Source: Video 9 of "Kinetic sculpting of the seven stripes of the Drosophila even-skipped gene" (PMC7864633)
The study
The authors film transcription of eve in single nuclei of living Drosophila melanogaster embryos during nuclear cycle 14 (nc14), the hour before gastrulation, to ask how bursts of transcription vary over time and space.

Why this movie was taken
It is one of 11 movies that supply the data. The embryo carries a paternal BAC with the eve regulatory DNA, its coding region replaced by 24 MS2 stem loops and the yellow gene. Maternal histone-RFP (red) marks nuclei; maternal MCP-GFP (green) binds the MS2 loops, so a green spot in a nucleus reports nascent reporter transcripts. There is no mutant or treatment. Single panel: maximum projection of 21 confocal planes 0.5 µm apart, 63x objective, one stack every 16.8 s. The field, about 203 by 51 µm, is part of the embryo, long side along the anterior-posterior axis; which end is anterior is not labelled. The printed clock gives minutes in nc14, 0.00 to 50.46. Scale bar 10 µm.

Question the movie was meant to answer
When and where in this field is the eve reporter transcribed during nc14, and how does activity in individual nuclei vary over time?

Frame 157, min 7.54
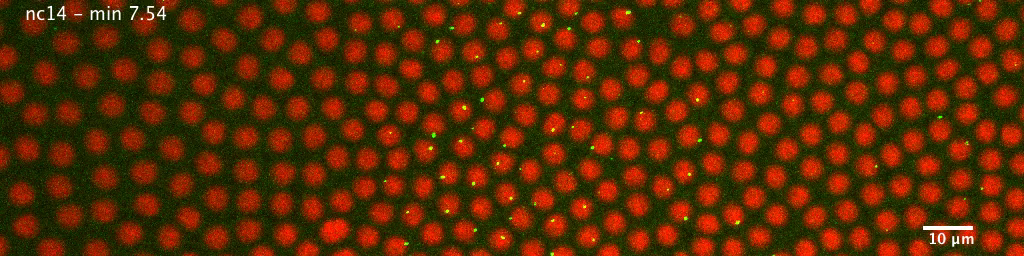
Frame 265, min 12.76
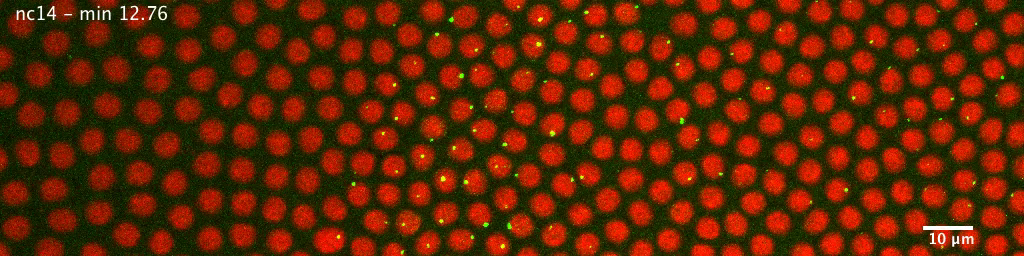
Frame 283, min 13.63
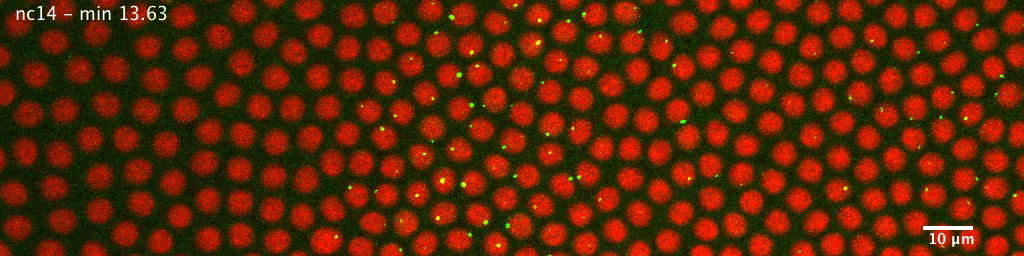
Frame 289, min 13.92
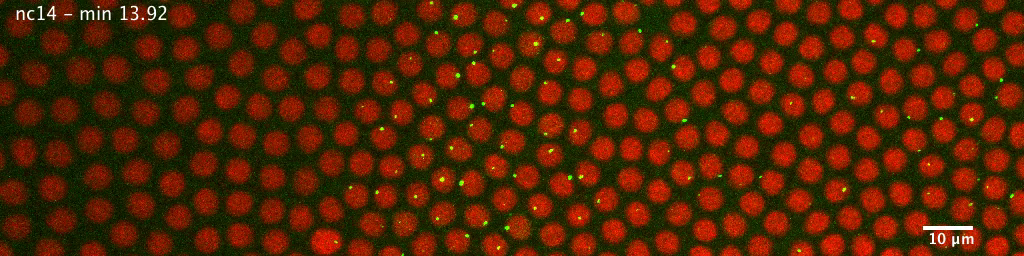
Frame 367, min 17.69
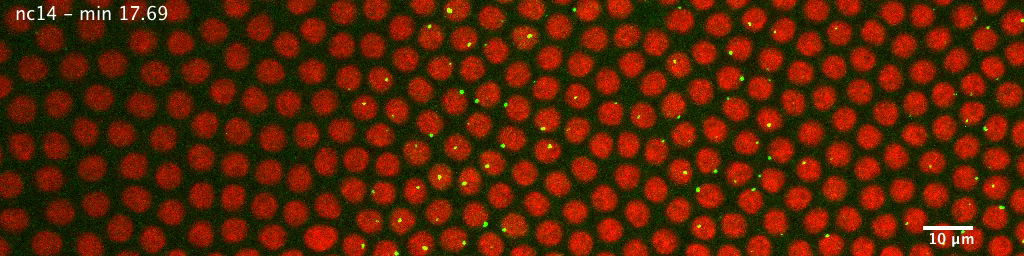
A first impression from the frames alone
A nucleus stops firing, stays dark for about 20 min, then joins the second band. Seen: by neighbour position this looks like one nucleus. It has an MCP-GFP dot at about 7.5-9.9 min and again at 15.7-18.6 min, and no clear dot in sampled frames from about 20 to 39 min. It regains a faint dot at 40.0 min that is strong by about 44.7 and still present at 50.46. The notes treat early gap loss and late recruitment as separate nuclei; here both happen in one. Inference: silencing in the gap is reversible and not a locked fate. The nucleus may pass through an early broad activation phase, then repression, then capture by the advancing band. That is far longer than an ordinary pause between bursts, and it asks whether two different enhancers drive the two active phases.

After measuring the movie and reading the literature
One nucleus transcribes, falls silent, then transcribes again
In a living fly embryo, one nucleus at the front edge of the second eve stripe used the gene early, showed no detectable transcription for about 20 minutes and then resumed, and 125 of 1,258 active nuclei tracked in five embryos had two bright periods at least 10 minutes apart.

The first reader was right about the nucleus. With all nuclei tracked by histone signal, one fits the description. Its reporter fires at about 7-11 min and 15-19 min, is dark from 19.4 to 39.4 min, returns weakly near 40 min and fires steadily from 43 min. The track is unbroken and the dot clearly belongs to this nucleus. In the dark period its green signal lies within the range of interstripe controls, though in the upper third, so very weak firing cannot be ruled out. The authors' promoter-state animation, flipped and registered, shows the same single stripe 2 nucleus on, off and on. That uses the same images but separate tracking.

The pattern repeats. Two bright periods at least 10 min apart occur in 125 of 1258 active nuclei over five embryos, and in every movie opened. Only 30 have a gap of about 20 min or more, and 27 of those also finish their first period by 20.5 min, like the index nucleus. The remaining cases were not checked by eye.

Return is spatially ordered. Just before it, posterior neighbours were more active than anterior ones in 106 of 125 nuclei, against 308 of 614 active control nuclei and 192 of 594 early-active nuclei that stayed dark. This fits an anterior flank gaining nuclei. Seventeen cases went the other way. Whether re-entering nuclei differ from first-time joiners was not tested.

Novelty is modest. The paper reports early interstripe bursting that clears near 25 min, and nuclei entering bursting at the anterior edge of every stripe (Figs 6, 7). Its example traces show an early burst, a short silence and sustained firing. In the parts read it does not join these events over a long silence or count such nuclei, but Video 20 displays one. Optogenetic work shows that 97% of Knirps-silenced eve 4+6 loci reactivate when Knirps is removed. What remains is the unperturbed, longer version.

The interpretation is partly supported. Silence of 20 min was not final in this nucleus. It is not shown to be repression, since no regulator was imaged, and a rare long pause remains possible at the lowest published switching-on rate (Fig 8). Nor is return the rule: by looser detection, 192 of 527 early-active nuclei that went dark for 10 min or more fired again while filmed. Two enhancers are possible, since the BAC carries the late element, but nothing here separates them. Lim et al. 2018 could not be opened, so earlier reporting is not excluded.

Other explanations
Two nuclei confused: about 2%. For: first reader used stills. Against: unbroken track, clear dot ownership, authors' tracking agrees.
Weak firing below detection, or focus loss: about 10-15%. For: 8-bit compressed projection; dark signal in the upper third of controls. Against: within the control range; Video 20 infers OFF.
Long chance pause: about 5-10%. For: Fig 8A gives a switching-on rate of about 0.15 per min in the dimmest nuclei, at which a 20 min wait has a chance near 5% (my arithmetic, exponential). Against: near zero at the average rate of 0.6 per min, and re-entries follow posterior-side activity, unlike controls.
Two enhancers, early stripe then late element: about 30% as a contributor; untested. For: the BAC carries both stripe enhancers and late element (Fig 1D). Against: one enhancer with changing inputs gives the same trace.

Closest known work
PMC7864633 (source; opened): same embryo; early interstripe bursting, clearing and quiescent-to-active switching at anterior flanks, with traces in Figs 3-4 showing short early silences. Left as new: the per-nucleus join, its length and a count.
PMC11513125 (nearest other paper; opened at passages): Knirps-silenced eve 4+6 loci, 97% reactivate within minutes of optogenetic Knirps export; repression reversible and memoryless over about 10 min. Left as new: return without perturbation, after 10-30 min, on a whole-locus reporter. Their unperturbed traces look irreversible.
PMC10948998 (opened at passages): eve-MS2 boundaries and timing under Krüppel dosage; no passage found on nuclei re-firing after silence.
PMC10373528 (not opened; abstract opening only): ftz boundary decisions with two enhancers, single-cell imaging.
PMC6099890, Lim et al. 2018 (could not be opened): cited by the source for stripe shifts; may already contain this.

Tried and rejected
Unflipped overlay of Video 20 gave inconsistent matches; a fitted vertical flip fixed it (25). Matching by segmented cells failed where cells merged, so positions were read by eye (25, 34). Checks returned nothing usable and were rerun (15, 17, 18, 34). Loose gap count (31 nuclei of 10 min or more, main movie) includes faint or ambiguous spots, so the strict 12 is used (7, 15). Two nuclei in video 10 (217 and 83) have identical windows and were not checked by eye (15). The flank test alone is partly expected for any nucleus joining an edge; the added controls show it is not a general gradient (44), but do not set re-entering nuclei apart from first-time joiners.

